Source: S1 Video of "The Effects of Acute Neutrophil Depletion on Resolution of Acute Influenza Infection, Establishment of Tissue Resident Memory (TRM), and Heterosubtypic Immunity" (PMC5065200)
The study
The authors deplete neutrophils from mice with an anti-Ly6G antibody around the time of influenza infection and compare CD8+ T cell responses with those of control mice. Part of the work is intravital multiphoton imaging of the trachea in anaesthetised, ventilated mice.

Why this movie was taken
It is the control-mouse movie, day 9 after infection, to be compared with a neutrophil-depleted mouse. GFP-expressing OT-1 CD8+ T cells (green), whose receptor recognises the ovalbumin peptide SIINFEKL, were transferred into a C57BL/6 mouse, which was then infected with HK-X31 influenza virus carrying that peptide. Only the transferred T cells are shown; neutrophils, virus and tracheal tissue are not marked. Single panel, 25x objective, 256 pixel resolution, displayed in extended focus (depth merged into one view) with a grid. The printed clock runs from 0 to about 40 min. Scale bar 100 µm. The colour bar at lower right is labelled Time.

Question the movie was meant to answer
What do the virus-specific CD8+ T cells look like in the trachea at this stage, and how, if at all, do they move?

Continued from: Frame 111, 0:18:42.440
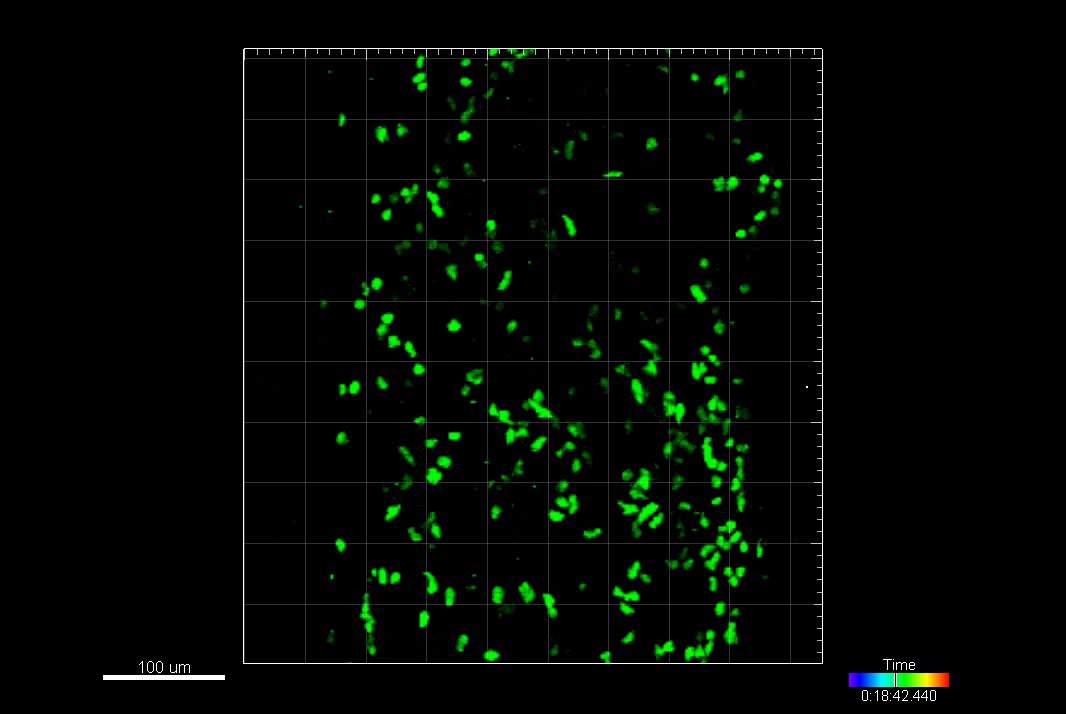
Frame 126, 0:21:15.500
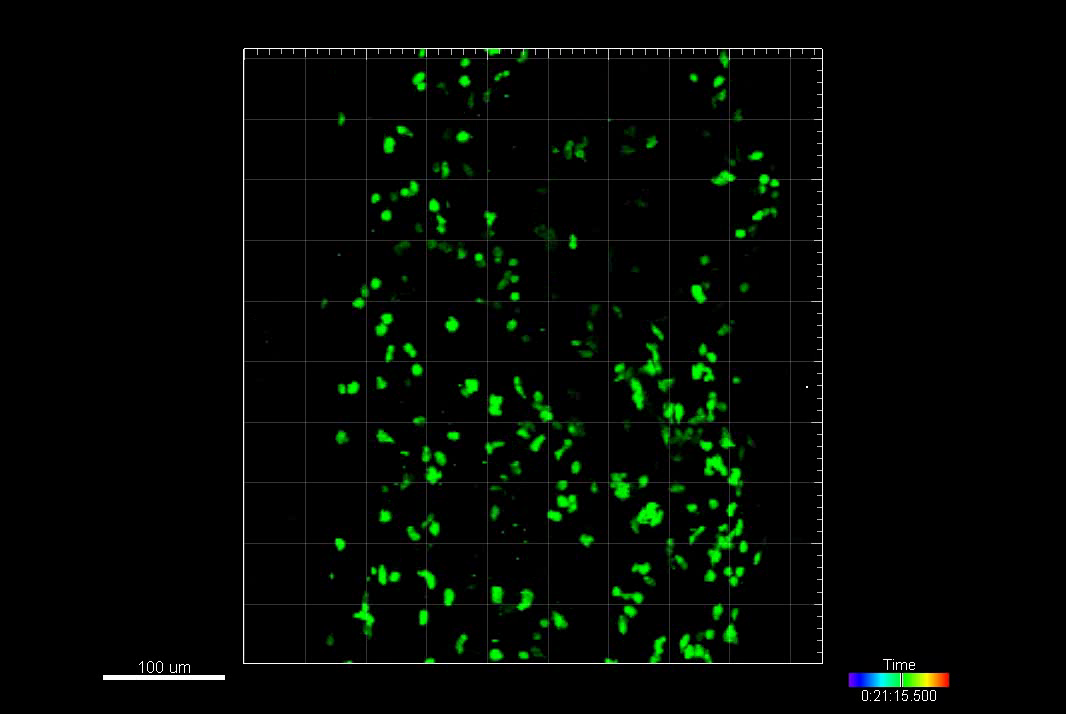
The OT-1 cells now regroup as much as they scatter. In the lower-right group, the paired rods hold for over a minute, then become a single lobed mass of compact bodies. Cells shortening and crawling against one another could do this, so their earlier stillness looks like a pause rather than lasting arrest. Just above, the bright cells stretch and shift about 16 µm away from the midline of this group, then pack into a second cluster. Overlap in depth could exaggerate both contacts.

In the central group, two touching cells round up into one blocky profile within 50 seconds and stay so, while a slender cell leaves the neighbouring pair by roughly 15 µm, mostly late.

Solo movement remains intermittent: the isolated cell that stepped forward earlier becomes compact and stalls, whereas one low in the field continues for about 16 µm (near 6 µm/min). Above centre, a 20 µm rod shortens toward its lower end, as rear retraction would produce. No antigen-bearing target is marked to explain these pauses.

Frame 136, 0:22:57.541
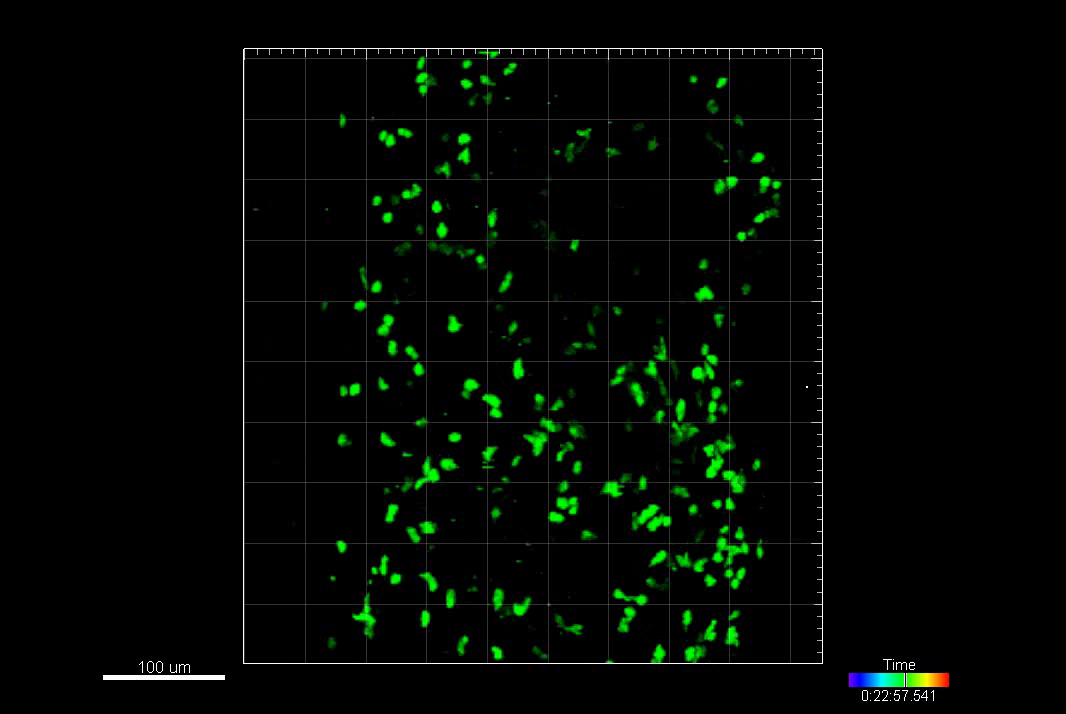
The OT-1 cells that had just packed together loosen again, so regrouping is as temporary as scattering was. In the lower-right group, the single lobed mass opens into slanted, nearly parallel bodies, as cells sliding along one another would. The cluster just above spreads sideways, then shrinks to one compact body; motion during scanning may exaggerate the spread.

In the central group, the blocky profile resolves into two staggered bodies. The slender cell that left its neighbours thickens as it advances about 15 µm (near 9 µm/min), so a T cell need not stay stretched to crawl. Another, below the lower-right group, covers a similar distance, becoming a slanted rod.

The solo traveller low in the field draws out, then resolves into two profiles: a brighter one about 14 µm further on and a fainter one left behind, so the stretch was probably two cells overlapping, or a trailing process pulling free. Nearby, two bodies joined by a thin bridge barely change, as does a compact trio further up. They could be held by adhesion or antigen, but earlier "held" cells later moved, so arrest is unproven.

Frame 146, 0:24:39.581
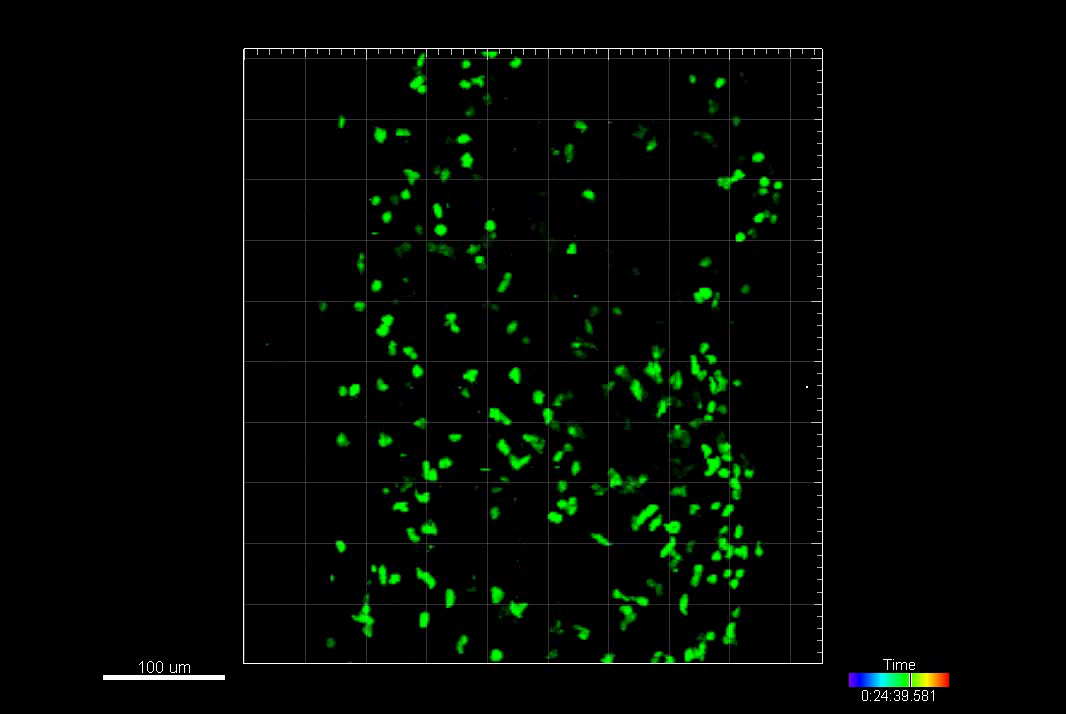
The OT-1 cells keep separating and advancing by short steps, while a few contacts last. In the lower-right group, one body draws away from the two parallel rods, and the slanted cell below advances about 12 µm toward it, so partners are being exchanged rather than the group dispersing. The compact cluster just above spreads again into a loose chain, perhaps partly through depth shift.

To the left of that group, a lone cell turns from compact to lobed to rod-like while moving roughly 11 µm (near 6 µm/min), as expected if competing protrusions give way to one leading edge. Above centre, a cell stretches to nearly 27 µm, then rounds up at its lower end, consistent with actomyosin retracting its rear. In the central group, the knot opens into a V-shaped cell and smaller bodies.

The bridged pair and compact trio persist, which modestly strengthens adhesion or antigen retention without proving either. A bright cell newly visible in the upper centre probably entered the imaged depth.

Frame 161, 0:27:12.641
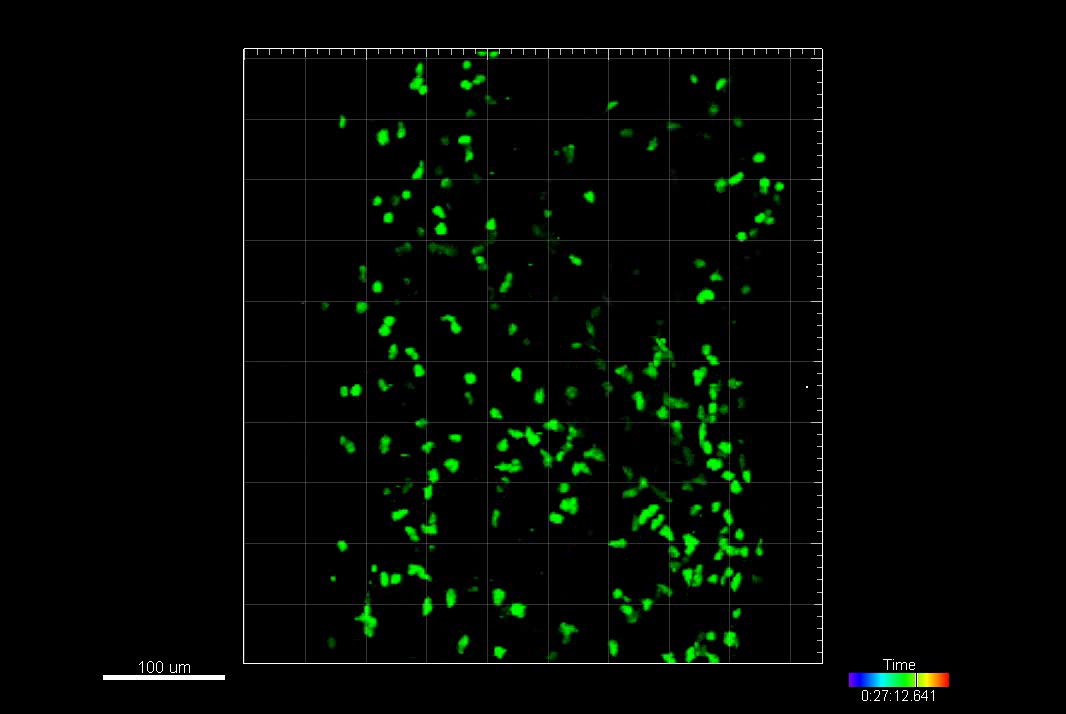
The OT-1 cells still search by stepping and pausing, and another of their lasting contacts gives way. The bridged pair below the lower-right group stays linked for over two minutes, then its bridge disappears and the bodies part, weakening the case for retention. The compact trio changes little and remains a candidate for adhesion or antigen arrest.

Two solo cells show the rhythm. Left of the lower-right group, a rod-like cell rounds up as it advances about 11 µm in the first 50 seconds, then slows and stretches. Low in the field, another moves similarly, then stalls and becomes lobed, as if competing protrusions had replaced a single front. In the sparse upper centre, what is probably one slender cell covers about 30 µm (near 12 µm/min), so crowding is not needed for fast crawling.

In the central group, the V-shaped profile gives way as cells link into a looser chain. Further right, a curved profile about 35 µm long persists, then separates into compact bodies, favouring aligned cells over one stretched cell.

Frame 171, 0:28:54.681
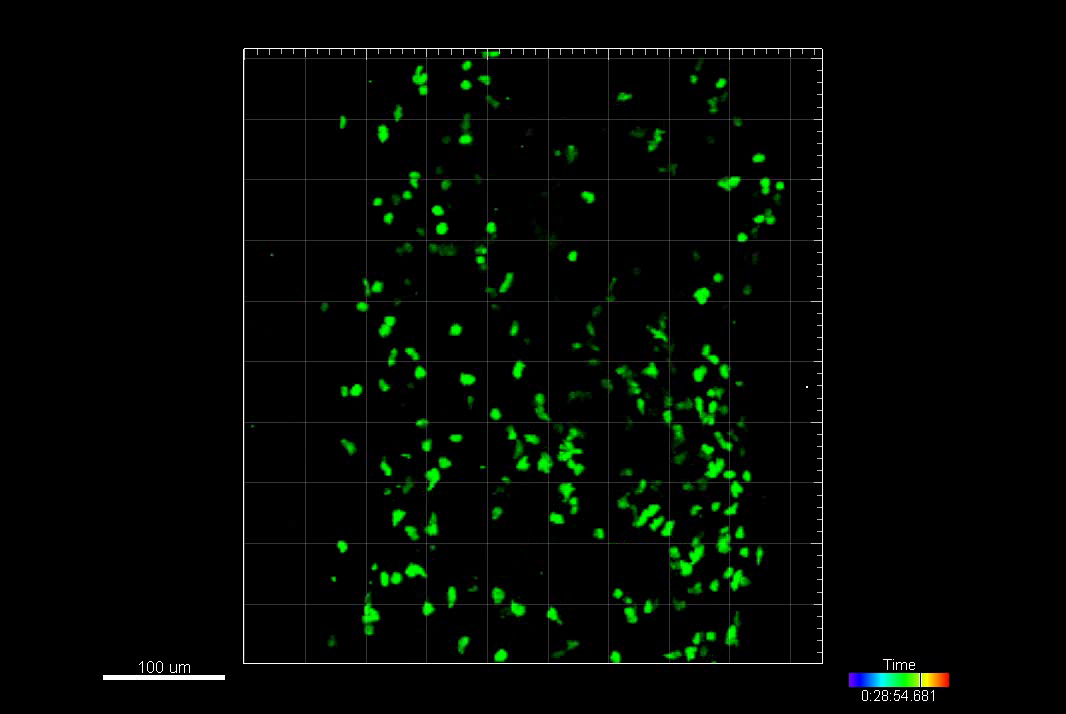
The OT-1 cells that paused in the last interval now start moving again, but back the way they came. The solo cell left of the lower-right group rounds up as it covers about 17 µm (near 10 µm/min), retracing its last advance. The lobed cell low in the field becomes compact while moving a similar distance back toward where it had been eight to ten minutes earlier. Such back-and-forth movement suggests T cells patrolling a short beat, perhaps confined by tissue or by lingering antigen, and fits competing protrusions resolving into one leading edge at the opposite end. A dim streak behind the lobed cell could be a trailing process, but probably belongs to a second, fainter cell.

In the central group, the loose chain packs into a dense stack on one side, while one cell leaves its upper edge and travels about 15 µm to touch a neighbour that stays put. Above it, a curved cell shortens into a compact body, as rear retraction would produce.

In the lower-right group, several bodies merge into a branching mass, then partly separate, while the slanted rods beside them hold. Peptide or adhesion could retain those rods, but neither is marked.

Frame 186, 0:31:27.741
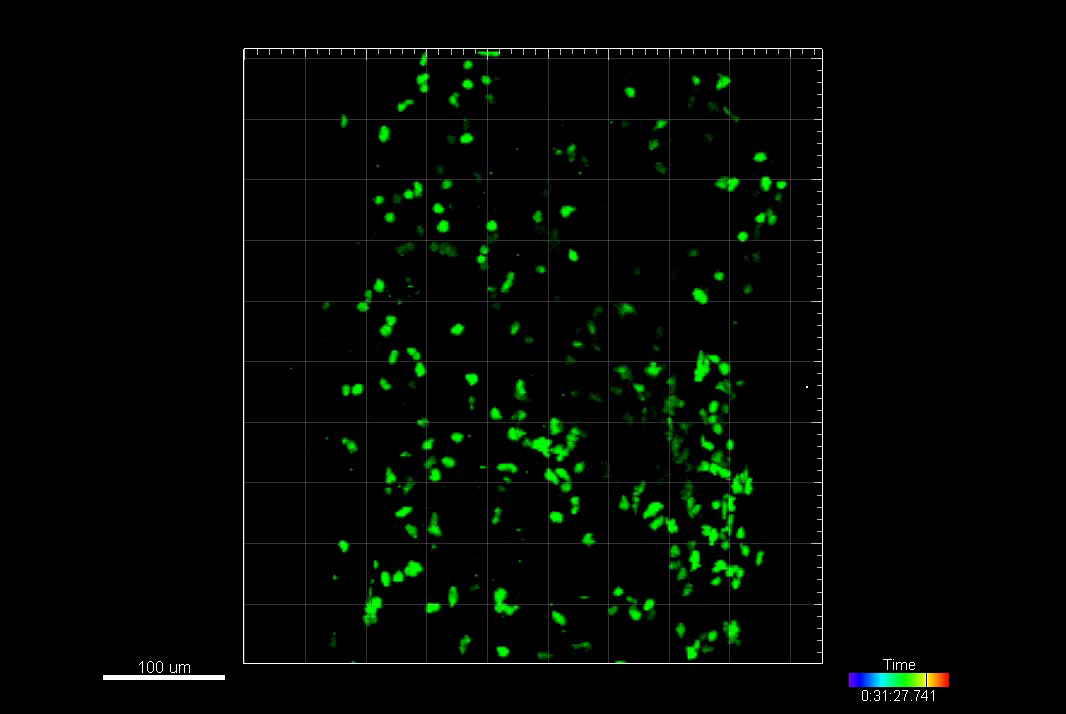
The OT-1 cells in the central group now reorganise more than they travel. The stack spreads and bridges to neighbours on its left, forming a V-shaped chain that lasts about a minute and contracts into a tighter cluster by the end. Above it, a slender cell shortens toward its lower end and joins the group, as rear retraction would produce. On the lower left edge, another leaves as a rod, advances about 12 µm, then stalls. Such traffic in and out suggests a temporary meeting place, perhaps a local cue or favourable matrix, though neither is marked.

In the upper centre, a bright cell covers about 20 µm, mostly in the last minute, whereas the solo cell left of the lower-right group moves about 10 µm further back along its beat, then stops: stop-and-go continues.

The slanted rods hold for most of the interval and loosen only slightly, while the branching mass below them breaks into compact bodies. Retention therefore remains plausible only for the rods.

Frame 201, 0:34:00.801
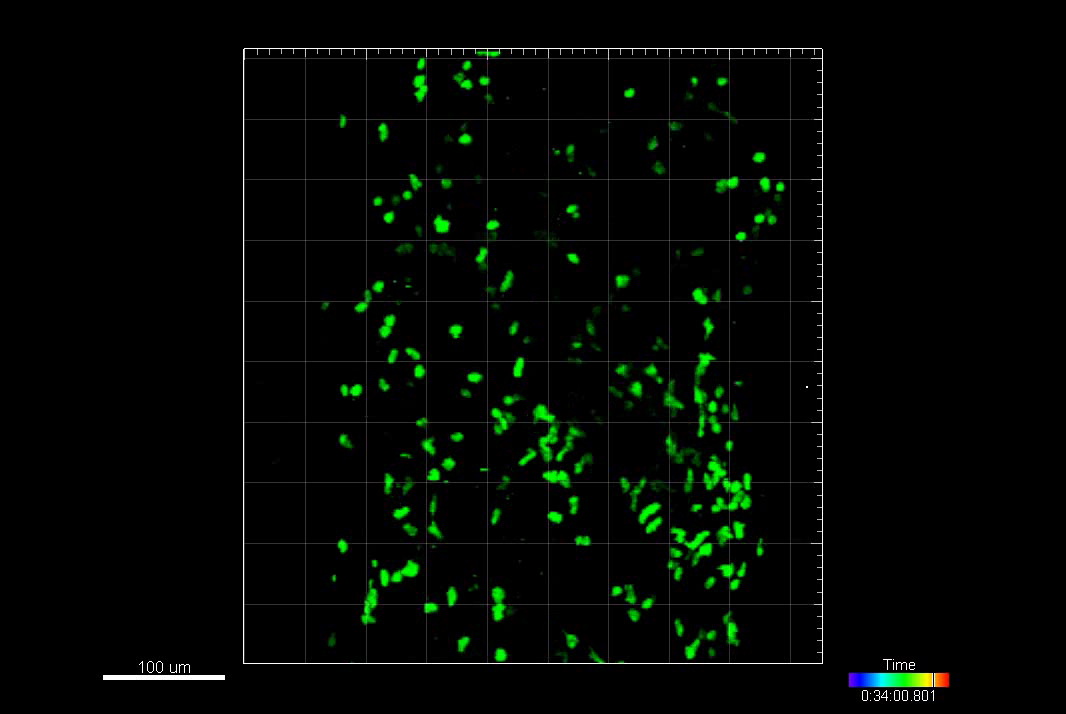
The OT-1 cells in the central group loosen again, supporting a temporary meeting place rather than stable aggregation. The cluster first tightens into a diagonal mass, then opens into slender bodies, while a cell just above the group becomes a rod, advances about 17 µm away and stalls for the last 50 seconds.

At the top of the dense right-hand group, a bright mass lengthens into a strand over 40 µm long, then a body pulls about 20 µm clear of its upper end. This favours several cells crawling in file, perhaps along a shared matrix track or tissue gap, although neither is marked.

Low in the field, the solo cell that had turned back sets out again, covering about 22 µm in steps (near 9 µm/min) in roughly its earlier outward direction, so its search too is a back-and-forth beat. In the lower-right group, scattered bodies reassemble into a branching chain, while the two slanted rods stay side by side. Their persistence slightly strengthens retention by adhesion or antigen, but confinement between tissue structures would look the same.

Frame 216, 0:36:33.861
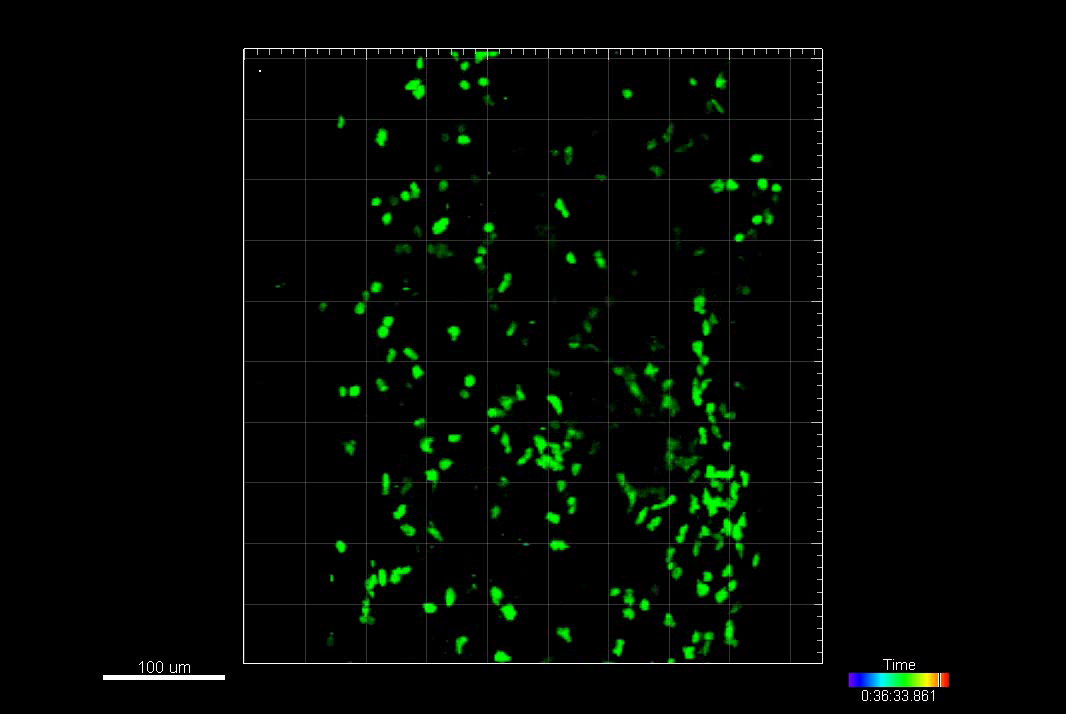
The OT-1 cells keep exchanging partners, and movement remains reversible. The rod-like cell above the central group, which had advanced away and stalled, probably turns back and covers about 20 µm toward the group (near 8 µm/min). Meanwhile, another cell leaves the group's upper edge by about 15 µm and elongates, while those left behind pack tightly. This two-way traffic supports a temporary meeting place, though any local cue is unmarked.

The strand in the dense right-hand group breaks into a line of compact bodies, strengthening my reading of several cells in file. Just below, the branching chain scatters as neighbouring cells form a bracket-shaped knot.

Of the two slanted rods, the lower barely moves. The upper, about twice its area, becomes wedge-shaped and then resolves into a short rod and a slender cell that touches a dimmer chain beside it, so it was probably two cells lying side by side. Contact here was close and long-lasting but not permanent, which favours slow local probing over firm retention.

A solo cell above and right of centre travels about 25 µm (near 10 µm/min), apparently mostly late. The solo cell left of the lower-right group leaves its old beat, moving about 20 µm toward the central trio.

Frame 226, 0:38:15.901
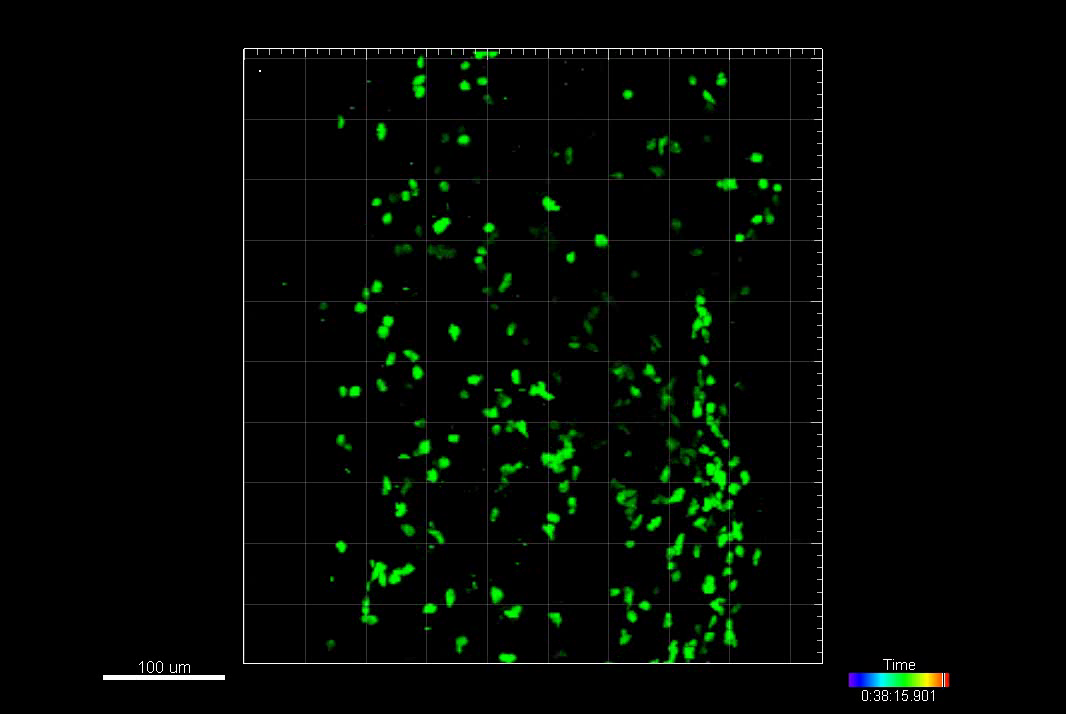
The OT-1 cells keep leaving and rejoining one another. The packed central group splits: its core condenses into one branching mass, while a cell probably leaves the left side, advances about 20 µm and touches a neighbour. The curved cell above moves about 16 µm further away and becomes lobed, as if probing in several directions. Below, another closes about 14 µm on a cell that stays put.

In the sparse upper field, a solo cell dims and thins while advancing about 17 µm, then rounds up bright, probably after crossing a shallower or deeper layer. Merged depth would hide that part of its path.

The bracket-shaped knot in the dense right-hand group breaks up and its bodies repack. Cells in the file above bunch without leaving its axis, consistent with an unmarked tissue track. The slender cell that separated from the slanted rods gathers into a stout body at its far end, as rear contraction would produce, still beside a dimmer profile; the rods themselves stay close together.

